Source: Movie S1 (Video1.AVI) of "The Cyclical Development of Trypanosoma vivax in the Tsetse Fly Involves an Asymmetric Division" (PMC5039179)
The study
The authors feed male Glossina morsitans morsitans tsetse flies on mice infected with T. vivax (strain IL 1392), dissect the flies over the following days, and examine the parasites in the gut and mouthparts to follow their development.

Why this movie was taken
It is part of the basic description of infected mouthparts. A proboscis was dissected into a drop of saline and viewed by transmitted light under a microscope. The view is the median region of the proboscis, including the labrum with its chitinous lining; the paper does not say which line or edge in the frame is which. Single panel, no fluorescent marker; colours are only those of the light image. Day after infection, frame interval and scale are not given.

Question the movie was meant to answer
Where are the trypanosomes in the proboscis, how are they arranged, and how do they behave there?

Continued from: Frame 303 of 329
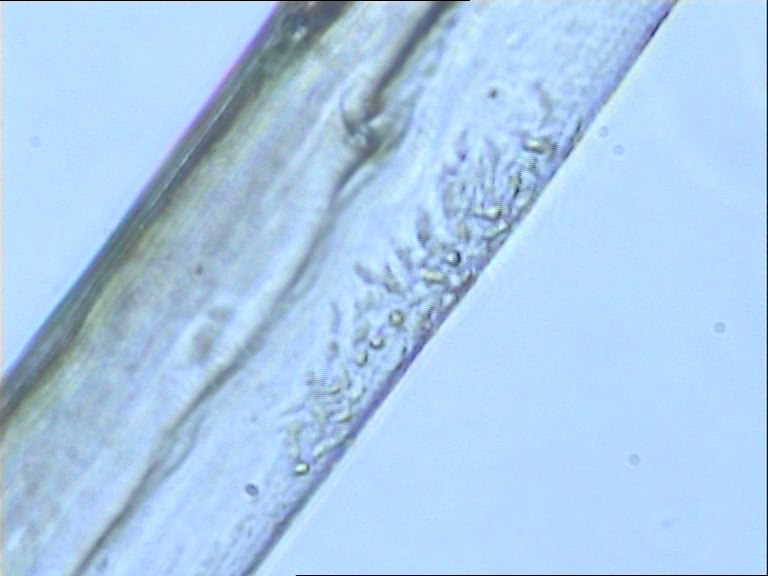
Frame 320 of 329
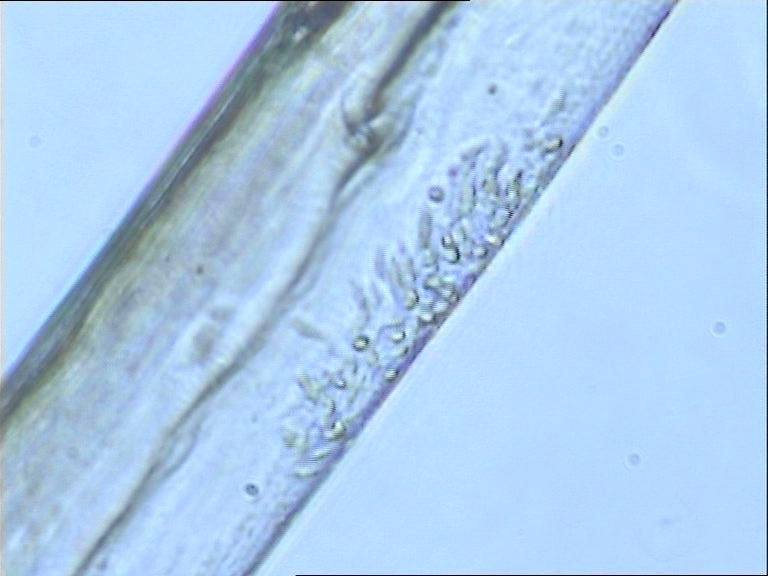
The trypanosomes again swing from lasting bases, each with its own timing and direction. In the lower colony, the slender cell set farthest inward starts nearly upright, sweeps until it points across the proboscis by about two-thirds of the interval, then barely moves. Mid-colony free ends keep slanting inward during that sweep, then turn more upright late, the opposite direction. One current would hardly produce this, so separately driven cells remain likelier. The slender cell is visibly set apart from the dense base, so a long, unseen flagellum may tether it.

The looped upper fringe opens into roughly parallel spindles. At its inner edge, a round body appears by about two-thirds through and then holds still, probably a free end turned toward the viewer, although a newly arrived cell cannot be excluded. The compact, ring-like body at the lower end persists until just past mid-interval, then gives way to elongated profiles, while rings sharpen in mid-colony later on; a slight jolt of the preparation near mid-interval may have contributed. The colony keeps its limits, with no clear detachment or division.

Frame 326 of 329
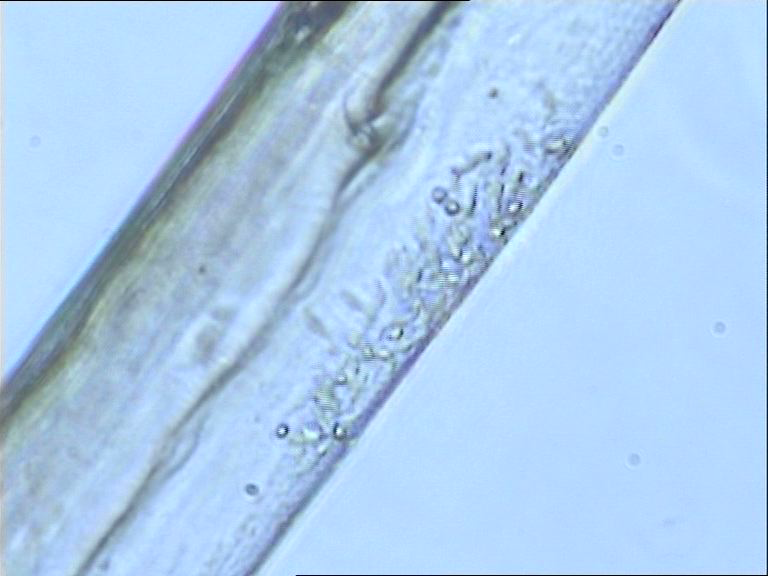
Neighbouring trypanosomes swing in opposite directions, as separately driven cells on flexible tethers would. The slender cell set farthest inward in the lower colony, which had pointed across the proboscis, steepens gradually. Over the same interval, the cell just above it leans from nearly upright to across, passing through a V with its neighbour. A single current would hardly do both.

In the upper fringe, the round body at the inner edge stays put, and a second appears beside it within the last third. It forms quickly and without a visible constriction or split, so it is more likely a neighbour turned end-on than a daughter. A nearby free end bends over the fringe by about two-thirds through and remains there.

The mid-colony ring fades early, while an isolated one appears at the lower end only in the current frame, perhaps a cell turning end-on or a new arrival. Tall mid-colony spindles blur late. The colony keeps its limits, with no clear departure.

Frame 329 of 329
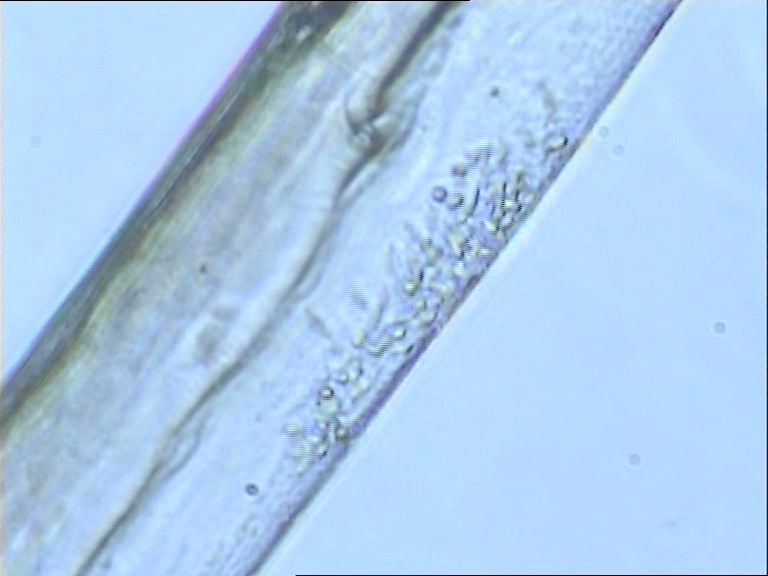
The trypanosomes beat independently to the end: one cell moves fast while its neighbour rests. The slender cell set farthest inward in the lower colony stays sharp and still, pointing across the proboscis, while the cell just above it breaks into comb-like lines in the current frame, a sign of movement during capture. Fluid flow would hardly spare one and move the other.

At the lower end, the isolated ring holds, then fades by about two-thirds through and gives way to a faint, broader profile in the same place. This favours one cell turning from end-on over the new arrival I left open. A ring farther up sharpens before the first is gone, so these are two cells. In the upper fringe, the round pair stays put, though one loses its crisp outline, and the arched free end suddenly moves.

The colony ends along the same wall as it began. Flagellar anchorage explains this best, but the anchors were never resolved, and no division or clear departure was seen.

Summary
*Trypanosoma vivax* probably holds its place in the fly's feeding tube by anchoring its flagellum to the cuticle while the cell body stays motile. The movie shows an established colony of dozens of cells along one side of the median proboscis, reaching inward about a third of its width and keeping nearly the same limits and level of movement from frame 1 to 329. By frame 51 neighbours turned in different directions, with rings, probably cells seen end-on, and spindles interchanging as cells rotated. One slender inner-margin cell makes the best case for tethering: about a single base it swung out and folded back repeatedly, farthest out near frames 10, 100, 145, 190, 252 and 319. Its sweeps were uneven, some stopping short of straight across the proboscis and the largest passing some 55° beyond. Neighbouring slender cells swung at different times (187–228) and in opposite directions (228–262, 320–326), which argues against a single fluid current. A brief jolt of the preparation (177–183) blurred the colony without dislodging it. Individually driven cells on flexible tethers explain this best. Free bloodstream cells of this same strain have been measured beating at about 27 times a second and swimming at about 30 μm/s (PMC4752354), so these slow sweeps are probably the net result of many unseen beats. No division or clear departure was seen. Real durations are unknown.

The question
The movie answers this partly. Location is clear within this view: the parasites form a dense band along one wall of the median proboscis, with few or none identifiable elsewhere (frames 1 and 329). That this wall is the labrum lining is plausible but unproven. Arrangement is fairly clear: a crowded base lies near the wall, with free ends fanning inward (51, 262); whether the colony also spreads in depth around the tube cannot be judged from this focal plane. Behaviour is clear as active, unsynchronised swinging without net travel (1–32, 78–119, 187–262, 303–329). Attachment is strongly suggested but not demonstrated. A thin hooked end shows on the slender cell (172–206), and a thin strand recurs at one wall site in mid-colony (36–42, 119–142, 160–214), but flagella and anchoring points are not resolved and the strand is later lost. Life-cycle stage cannot be determined.

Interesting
1. The colony has lasting edges, with apparently bare wall beyond both ends. This could reflect local division from a few founders, or a preferred patch of cuticle. I am confident of the edges in this focal plane, but not of their cause. Infecting flies with mixed fluorescent lines and imaging whole proboscises over days would test whether patches are clonal or recur at fixed sites.

2. The slender lower inner-margin cell pivots nearly two body lengths inward from the visible wall throughout. It may have an unusually long flagellum, or be anchored to lining at another depth. Confidence is high for the set-back position and low for the cause. Flagellar labelling with three-dimensional imaging, or electron microscopy, would distinguish these.

3. Cells alternate swings with pauses, and close neighbours differ. The slender cell rested along the proboscis for long stretches (32–78, 217–230, 272–298) and once held its extreme outward lean (179–197), yet crossed about 120° in a dozen frames (205–217). Beating may be intermittent or change direction, or crowding may hold some cells still. I am fairly sure of the uneven movement, but not of its source. High-speed imaging of labelled flagella in sparse and dense colonies would test this.

